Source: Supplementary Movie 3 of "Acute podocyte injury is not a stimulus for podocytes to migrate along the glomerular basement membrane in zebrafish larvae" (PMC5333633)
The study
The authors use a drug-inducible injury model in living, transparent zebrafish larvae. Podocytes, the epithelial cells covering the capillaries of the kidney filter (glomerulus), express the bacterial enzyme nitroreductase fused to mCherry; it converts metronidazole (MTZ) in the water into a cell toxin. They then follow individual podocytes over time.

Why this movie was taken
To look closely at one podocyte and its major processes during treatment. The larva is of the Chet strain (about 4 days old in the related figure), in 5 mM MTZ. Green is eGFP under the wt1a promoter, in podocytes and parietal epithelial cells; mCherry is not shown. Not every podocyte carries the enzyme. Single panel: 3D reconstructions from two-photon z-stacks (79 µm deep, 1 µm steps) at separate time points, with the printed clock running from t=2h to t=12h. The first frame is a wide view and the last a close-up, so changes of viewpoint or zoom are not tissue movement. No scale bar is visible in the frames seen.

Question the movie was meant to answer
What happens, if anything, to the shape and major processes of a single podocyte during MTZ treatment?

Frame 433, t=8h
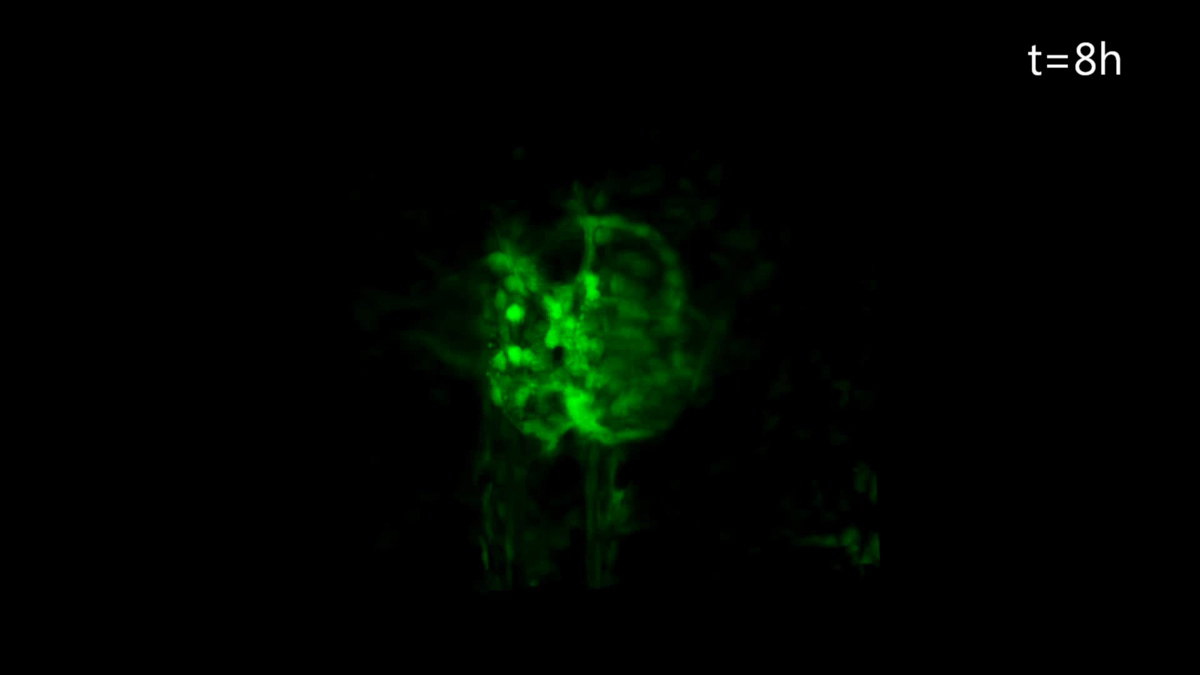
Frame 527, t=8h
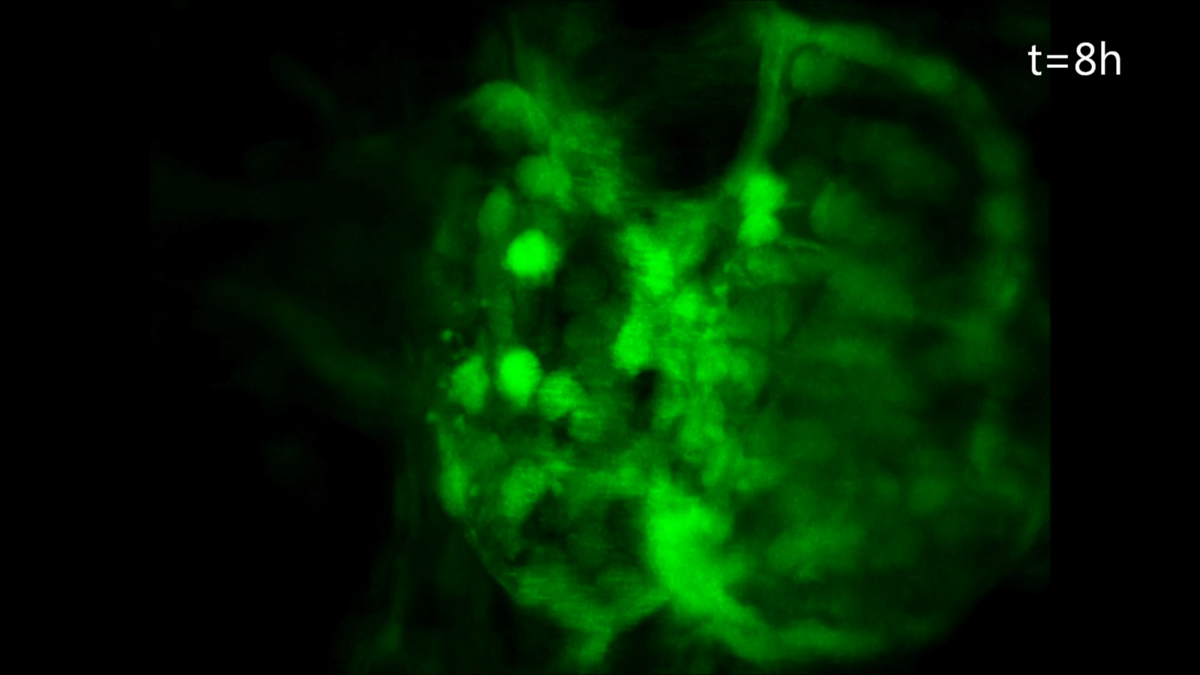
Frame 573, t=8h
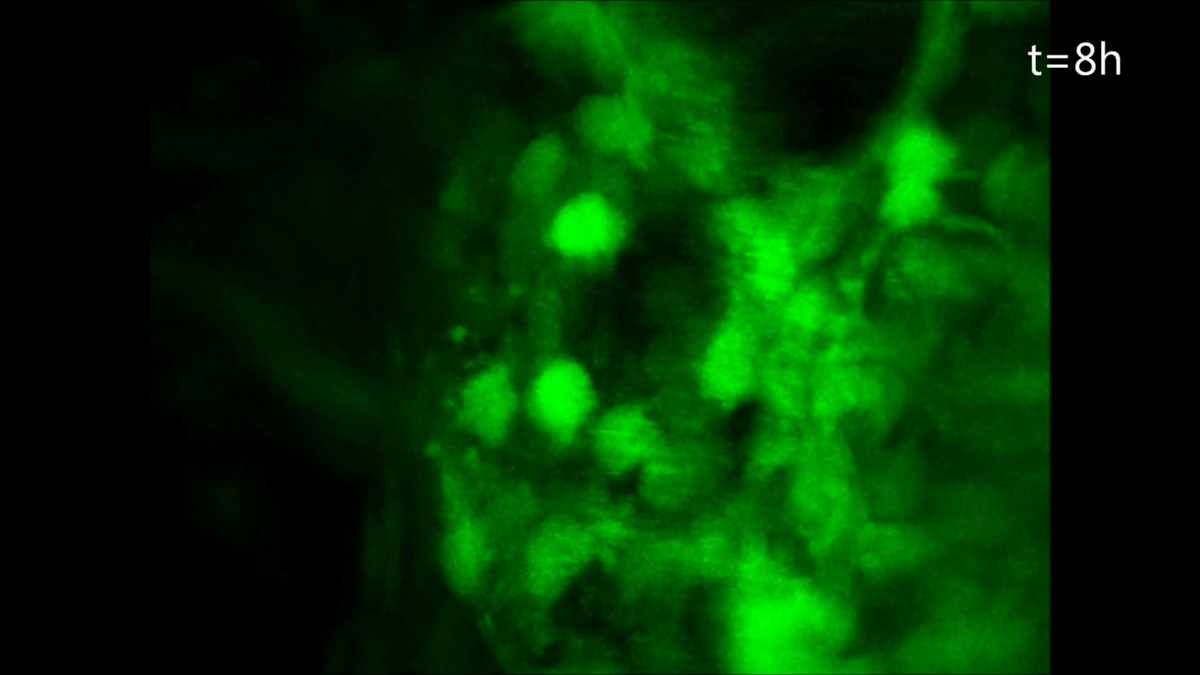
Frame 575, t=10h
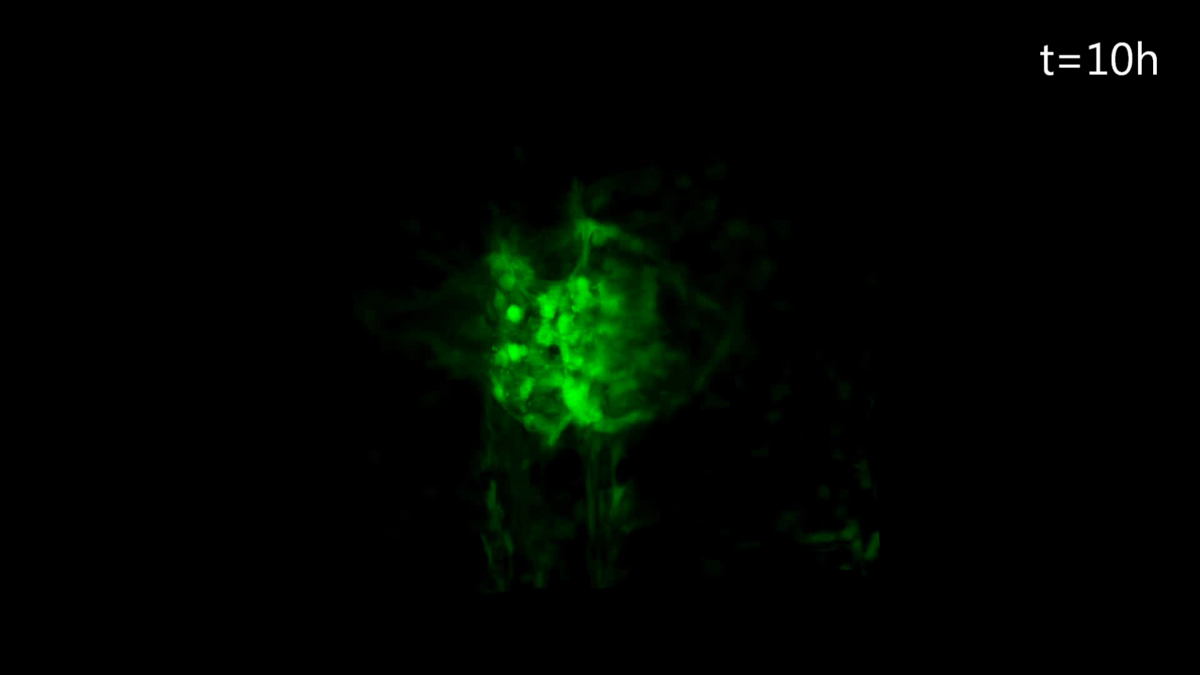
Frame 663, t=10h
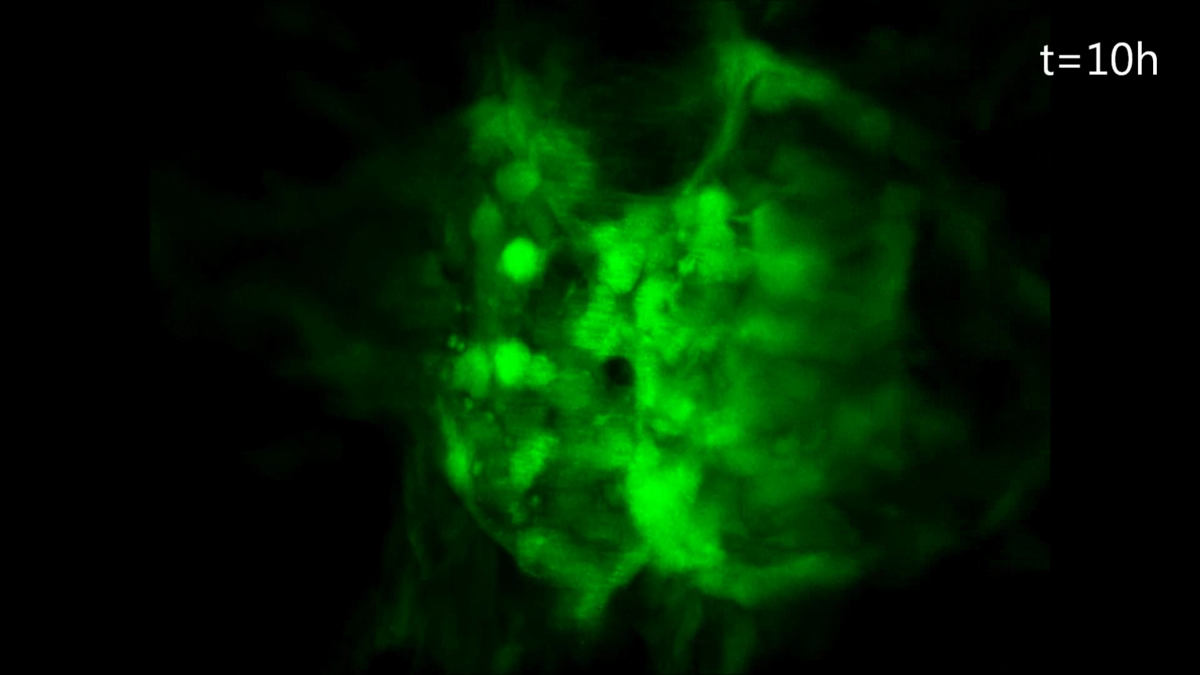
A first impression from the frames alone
Small round eGFP-positive beads appear as the projections vanish and are still there hours later. The frames show beads just outside the cell at 8, 10 and 12 h and none beside it at 2 to 6 h. Shed blebs or process fragments would fit. Filtrate is expected to carry loose particles from Bowman's space into the tubule, so beads at similar sites in three volumes suggest that they are tethered by strands too thin to see, stuck to the capsule, continually renewed, or in a space with little flow. Each option says something different about the injured filter. The same individual beads cannot be tracked between volumes.

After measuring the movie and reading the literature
Beads appear as a kidney-filter cell loses arms
Around one podocyte in one drug-injured zebrafish larva, fluorescent beads about one micrometre wide become more numerous as the cell's arms disappear and are seen in the next two volumes as well; whether they are broken-off pieces or knobs on unseen strands is not known.

A podocyte grips its capillary with branching major processes, which the source paper says are retracted in injury. The first reader saw beads where they had been. The decisive tests (membrane and death markers, imaging every few minutes, flow tracer) cannot be run on these files, so this report covers one cell in one larva.

The beads are real. The cell has clear processes at 2 and 4 h, fewer at 6 h and none at 8 h; beads surround it in all three later volumes. Clear round spots within 80 px number 1, 1, 1 at 2, 4, 6 h and 4, 3, 3 at 8, 10, 12 h. This depends on a detector chosen after looking: a loose one shows no trend. Nor did the beads start from nothing. A faint spot holds one site at 2-6 h, and a bead on a neighbouring cell at 4 h is as bright as the late ones.

Figure 3d appears to show this cell turned by 180°, with its clock 2 h later. Its single sections show processes at 0-4 h and beads in the same sector at 6-8 h. That argues against a projection artefact but is not a second cell. The authors mention retraction only.

Beads are present at 8, 10 and 12 h; that they are the same beads is not shown. Matches within 15 px are 4 of 7 and then 4 of 8, the first p=0.014 before and about 0.07 after correction for five intervals, the second p=0.12.

One other injured larva (Movie 2) shows two bright beads arising early; one ends as the knob of a stalk, which argues against free debris. The one enzyme-negative control has no comparable beads by eye, although automated spot density rises there too, from 2.3 to 7.3, against 1.4 to 48.3 in Movie 2, where fading spoils the comparison.

Beading or breaking of processes is the best account (0.6), shared equally between separated pieces and knobs on strands below ~1 µm. Vesicles in neighbouring cells and trapped debris remain possible. Stagnant filtrate is untested.

The nearest opened work beyond the source is Kriz's electron microscopy of podocytes shedding material as they detach; large-vesicle release is also known. What is left is the unremarked order of events beside one living cell. Brähler's mouse imaging could not be opened, so priority is uncertain. Some of what the paper calls retraction may be beading or fragmentation; imaging every few minutes from 6 to 8 h would decide.

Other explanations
1. Knobs on continuous processes below resolution (0.3, within the family above). For: in Movie 2 bead B becomes the knob of a visible stalk at frames 8-12; if identity holds, the brightest bead of Movie 3 moves toward the cell between 8 and 10 h. Against: no strands visible at 8-12 h, but resolution is ~1 µm.
2. Vesicles or material inside neighbouring cells (0.15). For: bright bead over a neighbour at 4 and 6 h; ring-like bead in Fig. 3d; many endosomes in injured podocytes by TEM. Against: those endosomes are electron-lucent and well below 1 µm.
3. Debris from other podocytes caught here (0.1). For: neighbours degrade too, and several detected spots lie over 80 px from the cell. Against: near-cell spots rise with this cell's process loss; clustering itself was not tested.
4. Artefact (0.05). Against: several zooms, single sections, a second larva. Doublets at 10-12 h may be affected by motion.
5. Other or undecidable (0.1).
Stagnant filtrate (low flow) is not an origin but a reason to stay; untested, and attachment would do instead.

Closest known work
PMC5333633 (source, opened): nearest; the beads are visible in Fig. 3d but described only as process retraction.
PMC4264519 (Kriz 2014, opened, passages read): in rat kidneys detaching podocytes shed pseudocyst walls and peripheral material and round up. Same: shedding during detachment. Different: fixed EM, pseudocyst walls, no ~1 µm beads followed beside one living cell.
PMC12346890 (Myette 2025, opened, passages read): stressed podocytes release large vesicles (about 100-1000 nm). Different: measured in urine and culture, not beside the parent cell.
PMC6050355 (opened, passages read): review; mentions dynamic apical protrusions in injured mouse podocytes (Brähler 2016).
PMC5084896 (Brähler 2016): tried, not available; whether it shows beads is unknown.
PMC6683479: not opened, abstract only, urinary podocyte microparticles. PMC8548465, PMC7665694: passages read, nothing on podocyte beads.
Left as new: an unremarked time order, in one cell, of process loss with bead appearance. Priority is uncertain without Brähler.

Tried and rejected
Loose counts in Movie 3: no time trend, dropped for a size-matched detector chosen afterwards.
Whole-field counts in Movies 2 and 4: with a noise gate, density rises from 1.4 to 48.3 per 100,000 px in Movie 2, but also from 2.3 to 7.3 in the control. At contrast >0.2 raw counts go 4 to 16 in Movie 2 and 0 to 6 in the control. Movie 2 dims, its masked area shrinks and pseudocysts form, so this is not used as evidence; it also means the control is not free of detected spots.
Tracking in Movie 2: bead A was lost by the tracker (residual 11.6 px at frame 6), though visible by eye to about frame 10. Bead B moved 8-9 px relative to tissue at frames 5-6, was steadier later, and becomes inseparable from a stalk; it is not clean evidence for a free bead. Frame 3 had much weaker spots there (21.6, 14.0 against 61.1, 51.2 at frame 4). Movie 2 scale is unknown.

